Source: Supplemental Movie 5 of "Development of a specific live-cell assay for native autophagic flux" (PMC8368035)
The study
The authors tag the autophagy protein LC3 at its own gene with a fluorescent protein, screen drug libraries for compounds that change autophagy, and test selected compounds in human motor neurons and in neuronal disease models.

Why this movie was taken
It looks at axons after treatment with one of the selected compounds. The cells are day 14 motor neurons made from human iPS cells by inducible expression of Ngn2, Isl1 and Lhx3, with GFP inserted at the MAP1LC3B gene. They were filmed live 5 h after adding 5 µM NVP-BEZ235, a dual PI3K/mTOR inhibitor. The single greyscale panel shows GFP-LC3: LC3 can be diffuse in the cytoplasm or on autophagosome membranes, where it appears as puncta. Playback is 3x actual speed; the frame interval is not given. The caption gives a 10 µm scale bar, but none is visible in the first and last frames. The microscope was probably an ONI Nanoimager with a 100x objective, as for the paper's other imaging of these neurons. No untreated movie of these neurons is supplied.

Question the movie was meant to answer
How is GFP-LC3 distributed in the axons of treated neurons, and does any of it move, in what direction and how fast?

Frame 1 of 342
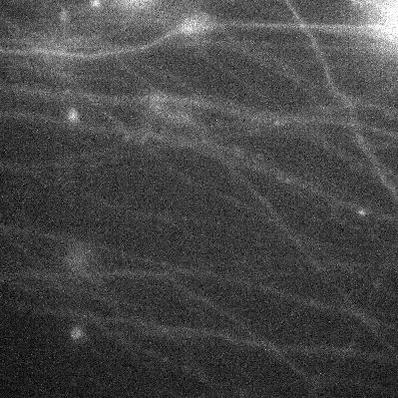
These human motor neurons extend long, thin axons that must clear worn-out proteins and organelles far from the cell body. In other neurons, autophagosomes form mainly in the distal axon, where lipidated LC3 is anchored in their membranes; dynein then carries them along microtubules toward the soma as they fuse with lysosomes and acidify. mTOR normally restrains the start of this pathway, so five hours of NVP-BEZ235 should release that brake, although blocking PI3K could also affect the lipid signalling autophagosomes need if it reaches the class III enzyme. Because GFP sits at the native LC3 gene, its dim signal reflects endogenous LC3 levels, and GFP tends to fade once acidified.

At this moment most axonal LC3 looks diffuse, faintly filling a loose mesh of crossing axons. Only a few puncta stand out: a compact one on a thin axon is a good autophagosome candidate, while rounder, blurrier spots with no clear axon beneath them could be out-of-focus vesicles or debris. One axon swells into a bright varicosity and runs toward an intense, defocused mass, probably a cell body. A single frame cannot show movement, and with most somas unidentified, travel toward or away from them will be hard to assign.

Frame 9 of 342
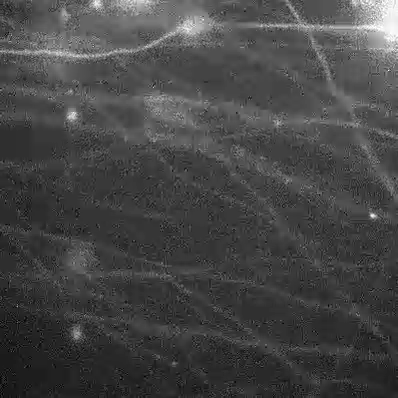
The compact GFP-LC3 punctum is being carried along its axon, which strengthens the case that it is an LC3-bearing vesicle, probably an autophagosome. It advances steadily in one direction, without visible reversal, by about two of its own widths. Such sustained travel along the axon fits motor-driven microtubule transport better than free diffusion. In other neurons dynein would be the likely motor for a mature autophagosome, but this axon's soma is not identified, so the run could be retrograde or anterograde. Without a frame interval or scale, it also has no speed yet.

Far across the field, another axon holds two fainter puncta, about four widths apart. Both move the opposite way to the bright vesicle, and the rear one gains on the front one, so two cargoes on one axon are already moving at different rates. Weaker puncta on neighbouring axons stay put, perhaps paused or docked, and the rounder blurred spots also remain still. The apparent fading of diffuse axonal LC3 mostly reflects video compression, so it is not evidence of LC3 consumption or degradation.

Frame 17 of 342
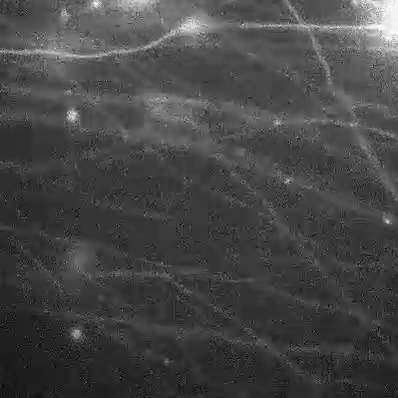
The LC3-bearing vesicle keeps running along its axon, now covering at least two of its own widths in the same direction with no clear pause or reversal. Sustained travel of this kind points to a motor staying engaged on the microtubules. The vesicle looks slightly dimmer and broader by the end, more likely because it is leaving focus than because acid is quenching its GFP.

A second punctum, farther back along what looks like the same axon, stays in place. One axon may therefore hold both moving and stationary LC3 structures, the latter perhaps tethered, paused or still forming. It looks sharper at the end, but heavy compression distorts detail here, so this is not evidence of new LC3 recruitment.

The fainter pair on the other axon has also moved on, opposite to the bright vesicle, and the two puncta have drawn slightly closer. Compression nearly freezes parts of the image at this stage, so their step-by-step pace cannot be trusted, only their net shift. Because neighbouring axons may run in opposite orientations, these opposing runs could both be retrograde.

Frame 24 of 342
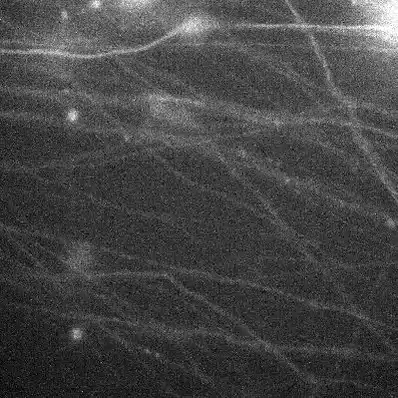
The two LC3 puncta travelling together on one axon are closing on each other. The rear one is carried about two of its own widths while the front one moves by less than one, always opposite to the bright vesicle, so the gap between them shrinks to about two widths. Directed motion of both makes motor-driven transport convincing, and their unequal rates on a single axon show that speed is set partly by each cargo and not only by its track.

The bright vesicle advances about one width, clearly slower than before. Its slowing could reflect weaker motor engagement or crowding along the track, but I cannot tell which from this. Because it is close to the edge of the view, its slowing may not be followed for long.

Several weaker puncta, including the one behind the bright vesicle, hold position on their axons, so transport and arrest coexist in this treated network. Diffuse LC3 now outlines many more axons, but the compression refresh explains this better than new LC3, as does the loss of contrast in the puncta.

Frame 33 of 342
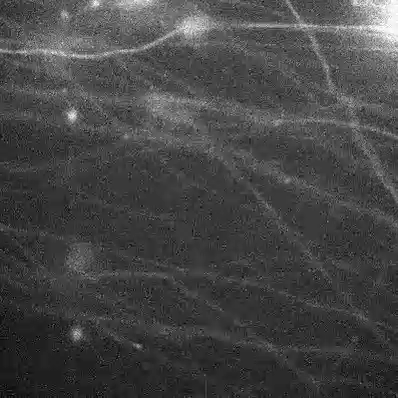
The rear LC3 punctum catches the front one, and from about frame 30 the two travel on as a single, brighter spot along their axon. The rear punctum covers about four of its own widths without a visible pause or reversal, a long one-way run that firmly favours motor-driven microtubule transport over diffusion. The spot becomes more compact and distinct by the end mainly because two signals now overlap. The two vesicles may have fused, may be carried together, or may only lie too close to resolve; a fusion of membranes cannot be seen at this resolution. In other neurons, autophagosomes fuse with endosomes and lysosomes as they travel toward the soma (PMC10778363), but here nothing identifies either partner or the soma.

The brighter vesicle reaches the edge of the view and is no longer distinguishable there. It most likely left along its axon; acid quenching or degradation is not needed to explain its loss.

The punctum behind it and another on a crossing axon stay put while transport continues nearby, so their arrest is local rather than a general failure of axonal transport. They may be tethered, paused or still forming.

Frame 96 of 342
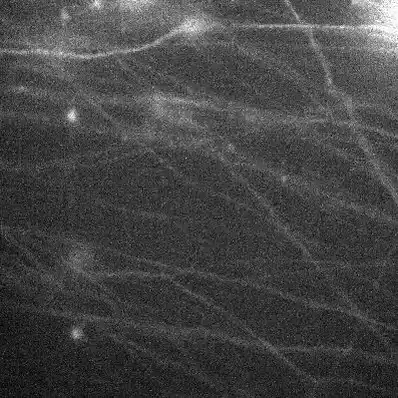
LC3 structures now move along several axons, in both directions and at different speeds, so movement is not an all-or-none property of these treated neurons. The joined pair runs on well beyond its meeting point, becoming broad and faint as it probably leaves focus. A punctum on the axon beside the stationary bright spot, at rest early on, is carried about eight of its own widths without visible reversal and speeds up as it goes. A small, sharp punctum on another axon runs several widths the opposite way, toward the side where the first bright vesicle left, so traffic is not all in one direction.

A softer spot near the axon crossings first creeps away from them, then reverses near frame 50 and moves back by about four widths. Such a reversal suggests opposing motors acting on one cargo. The punctum long held on the uppermost crossing axon lets go near frame 80 and shifts a few widths as it blurs, so arrest here can end. The punctum on the next axon shifts by less than its width and is essentially held. Without knowing the somas, I cannot call any of these runs anterograde or retrograde.

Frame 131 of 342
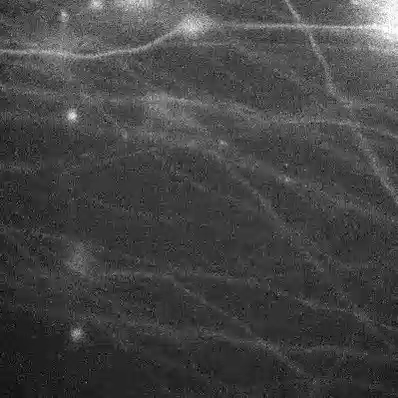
Transport continues at unequal speeds in these treated axons, and in both directions. On the axon nearest the stationary bright spot, the LC3-bearing vesicle is carried about four more of its own widths, slows briefly near the edge of the view, then leaves. A small punctum on the axon entering the crossings, at rest until now, sets off near frame 100 and travels about four widths the opposite way. A start after so long a rest fits a motor re-engaging or a tether letting go.

The punctum near the axon crossings continues its slow creep by about two widths, heading as the departing vesicle did. The small sharp punctum farther out creeps several widths the other way. The blurred structure that left the upper crossing axon pauses for about 25 frames, then begins to move again at the end. The punctum farther along the crossing axons shifts by less than its width, so I still read it as held. Another small punctum stays put at a different crossing.

The two round bright spots remain fixed, which fits debris or stalled structures better than transported autophagosomes. No new LC3 puncta clearly form. Axonal LC3 dims slowly and evenly, as bleaching would produce, so it says little about flux.

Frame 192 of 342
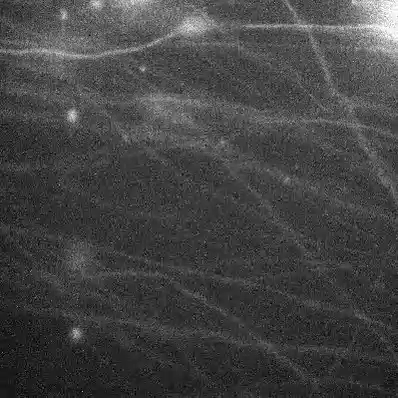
An LC3-bearing vesicle that had been resting is now making the longest fast run so far, showing that rapid axonal transport persists under NVP-BEZ235. It sets off from the upper crossing axon, where a blurred LC3 structure had paused, passes the hazy patch and follows a straight, oblique path toward the thick neurite. It covers about twenty of its own widths, at a fairly even pace without visible pause or reversal. That suits motors staying engaged on a microtubule track, and the vesicle is probably an autophagosome. It is faint and blurred at first and sharpens beyond the hazy patch, probably by coming into focus, so this is the departure of an existing structure rather than the formation of a new one. Its axon is barely visible, presumably because it contains little diffuse LC3. Its soma is unknown, leaving retrograde transport likely but unproven.

The small punctum entering the crossings moves a little farther, then stops near frame 157, close beside the punctum that had crept there from the other side. That one now holds position to within its own width, as does the punctum farther along. Both stay distinct from their axons. A sharp, small punctum on a neighbouring axon creeps on slowly in the opposite direction to the fast vesicle.

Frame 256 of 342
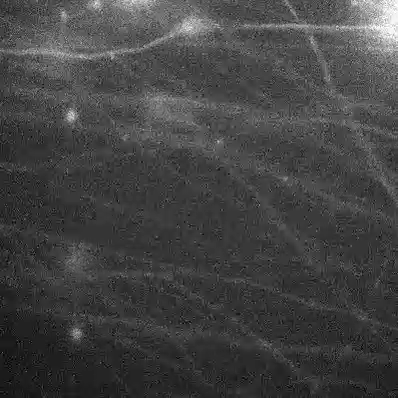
The rapid LC3-bearing vesicle goes from sustained transport to arrest. It completes its oblique run, slows from about frame 205, and comes to rest by about frame 228 at the lower edge of the thick neurite. It can be followed the whole way, so the stationary punctum there is the same vesicle. It then holds to within its own width. A gradual slowing before the stop suggests that the motors met growing resistance or an opposing motor, or that the vesicle was caught by a tether or obstruction where its axon reaches the neurite. A path turning out of the focal plane could also make it look slower. Overlap in projection does not show that it entered the neurite.

The puncta at the axon crossings hold position. Farther out, a small, sharp punctum advances about four widths in the opposite direction to the fast vesicle, partly in a short faster step near frame 218. A second small punctum nearby reverses near frame 190 and drifts back about three widths, as if opposing motors share it. The slow dimming of diffuse axonal LC3 fits bleaching. With no untreated movie, neither the arrest nor the reversal can be attributed to NVP-BEZ235.

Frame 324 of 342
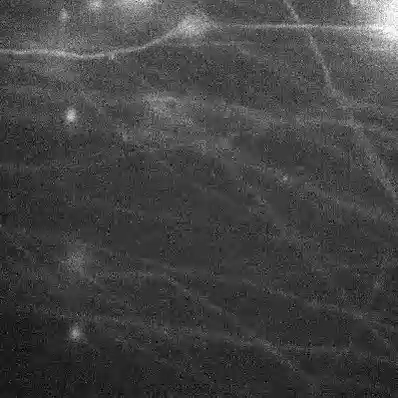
The larger axonal LC3 structures are now mostly held in place, while smaller ones still move slowly. The vesicle that stopped beneath the thick neurite stays put throughout, so its arrest is lasting rather than a brief motor pause. A tether, an obstruction or balanced opposing motors could hold it.

Two other puncta, one below the hazy patch and one farther along the crossing axons, also hold their positions. The punctum between them drifts slowly outward by about a width or more, back toward where it came from, and loses its compact outline near the end. It may be leaving focus, so this is not evidence of acidification or LC3 release.

On the axon beyond, a sharp small punctum creeps on by about three widths in its usual direction and slows. A second, which had drifted back, turns again near frame 285 and moves outward by about four widths. Repeated turns like these fit cargo pulled by opposing motors. Diffuse LC3 still outlines the axons, with no clear new puncta. Fast runs are absent here, but they were infrequent before, so this does not show that NVP-BEZ235 has stopped transport.

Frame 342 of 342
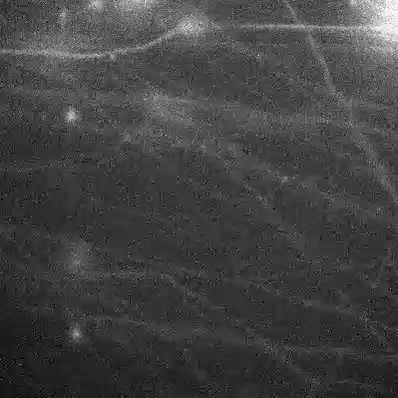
The axons end with most of their larger LC3 structures held in place. The puncta beneath the thick neurite, below the hazy patch and farther along the crossing axons all keep their positions, which favours lasting tethering or obstruction over brief motor pauses. The punctum between them is visible again because it has moved, sliding about another width outward, so its dimmer outline reflects movement and focus rather than LC3 release. The small punctum that had turned outward turns back once more. A faint punctum also runs about three widths past the lower of the two fixed round spots, so transport has not stopped.

Over the whole movie, axonal GFP-LC3 is mostly diffuse, with few puncta. Several make sustained, probably motor-driven runs in either direction; others creep, reverse, or stay arrested, and one structure passes from rest to a long run and back to rest. With the somas, scale and frame interval unknown, neither retrograde direction nor absolute speed can be assigned. Without an untreated movie, neither the runs nor the arrests can be credited to NVP-BEZ235.

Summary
These axons clear worn-out material by enclosing it in autophagosomes, whose membranes carry lipidated LC3; in other neurons dynein then carries them to the soma (PMC10304398). mTOR inhibition should promote their formation, but treatment began 5 h before filming, so the initial response was not seen.

Most axonal GFP-LC3 stayed diffuse, with few puncta. A bright vesicle, probably an autophagosome, ran along its axon and left view by about frame 34. On another axon two fainter puncta ran the opposite way; the rear one caught the front one near frame 30 and they went on as one spot. Another punctum, at rest until about frame 20, ran out of view by about frame 135. The longest fast run was made by a structure that rested on the upper crossing axon until about frame 80, shifted, paused, then from about frame 126 travelled some thirty vesicle widths. It slowed and stopped beneath the thick neurite by about frame 228, and stayed there to the end.

A punctum near the axon crossings crept outward, turned near frame 50, settled by about frame 150 and drifted outward again late. Smaller puncta crept the other way or reversed. I saw no clear new puncta form. Diffuse axonal signal fell steadily by about a quarter, which fits bleaching and cannot be read as LC3 turnover.

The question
The movie answers this partly. Distribution is fairly clear: axonal GFP-LC3 is mainly diffuse, with sparse puncta. Movement is also clear: several run persistently (frames 1–34, 20–135 and 126–228), others creep, reverse or pause, and the punctum farther along the crossing axons holds throughout. The fixed round spots shift by only about a fifth of a vesicle width, so stage drift does not explain the runs.

Runs go both ways across the field, but without known somas they cannot be called retrograde or anterograde. Only relative speeds can be judged: the fast vesicle covers about one width in three frames, the slowest creepers one width in ten or more. If the scale equals that of the companion axon movie, which has a bar, the long run is roughly 18 µm, but this is unconfirmed and the frame interval is missing. With no untreated movie, the effect of NVP-BEZ235 on any of this is unanswered.

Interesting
1. Two puncta on one axon converge near frame 30 and then travel together (frames 1–45). This could be fusion of two autophagic vesicles, or joint transport without fusion. The meeting is clear, fusion is not. Test: two-colour labelling of LC3 and lysosomes at higher resolution, looking for content mixing.

2. The same structures switch state: one goes from rest to a long run to arrest, a small punctum starts near frame 100 and stops near frame 157, and two others reverse. In other neurons, opposing kinesin and dynein on one autophagosome cause pauses and reversals (PMC10304398), and mature autophagosomes can be more stationary or bidirectional (PMC10778363). Either could apply here; confidence in the cause is low. Test: motor inhibition, with LC3 and lysosomes tracked together, with and without drug.

3. Several puncta stop at or near places where processes cross: the fast vesicle at the thick neurite, and two puncta arriving from opposite sides that settle close together at the axon crossings (frames 157–300). Crossings might obstruct transport or hold tethering sites, though overlap in projection could be coincidence. Confidence is low to moderate. Test: three-dimensional imaging with membrane labels and EB3 comets for microtubule polarity, comparing pause rates at and away from crossings.

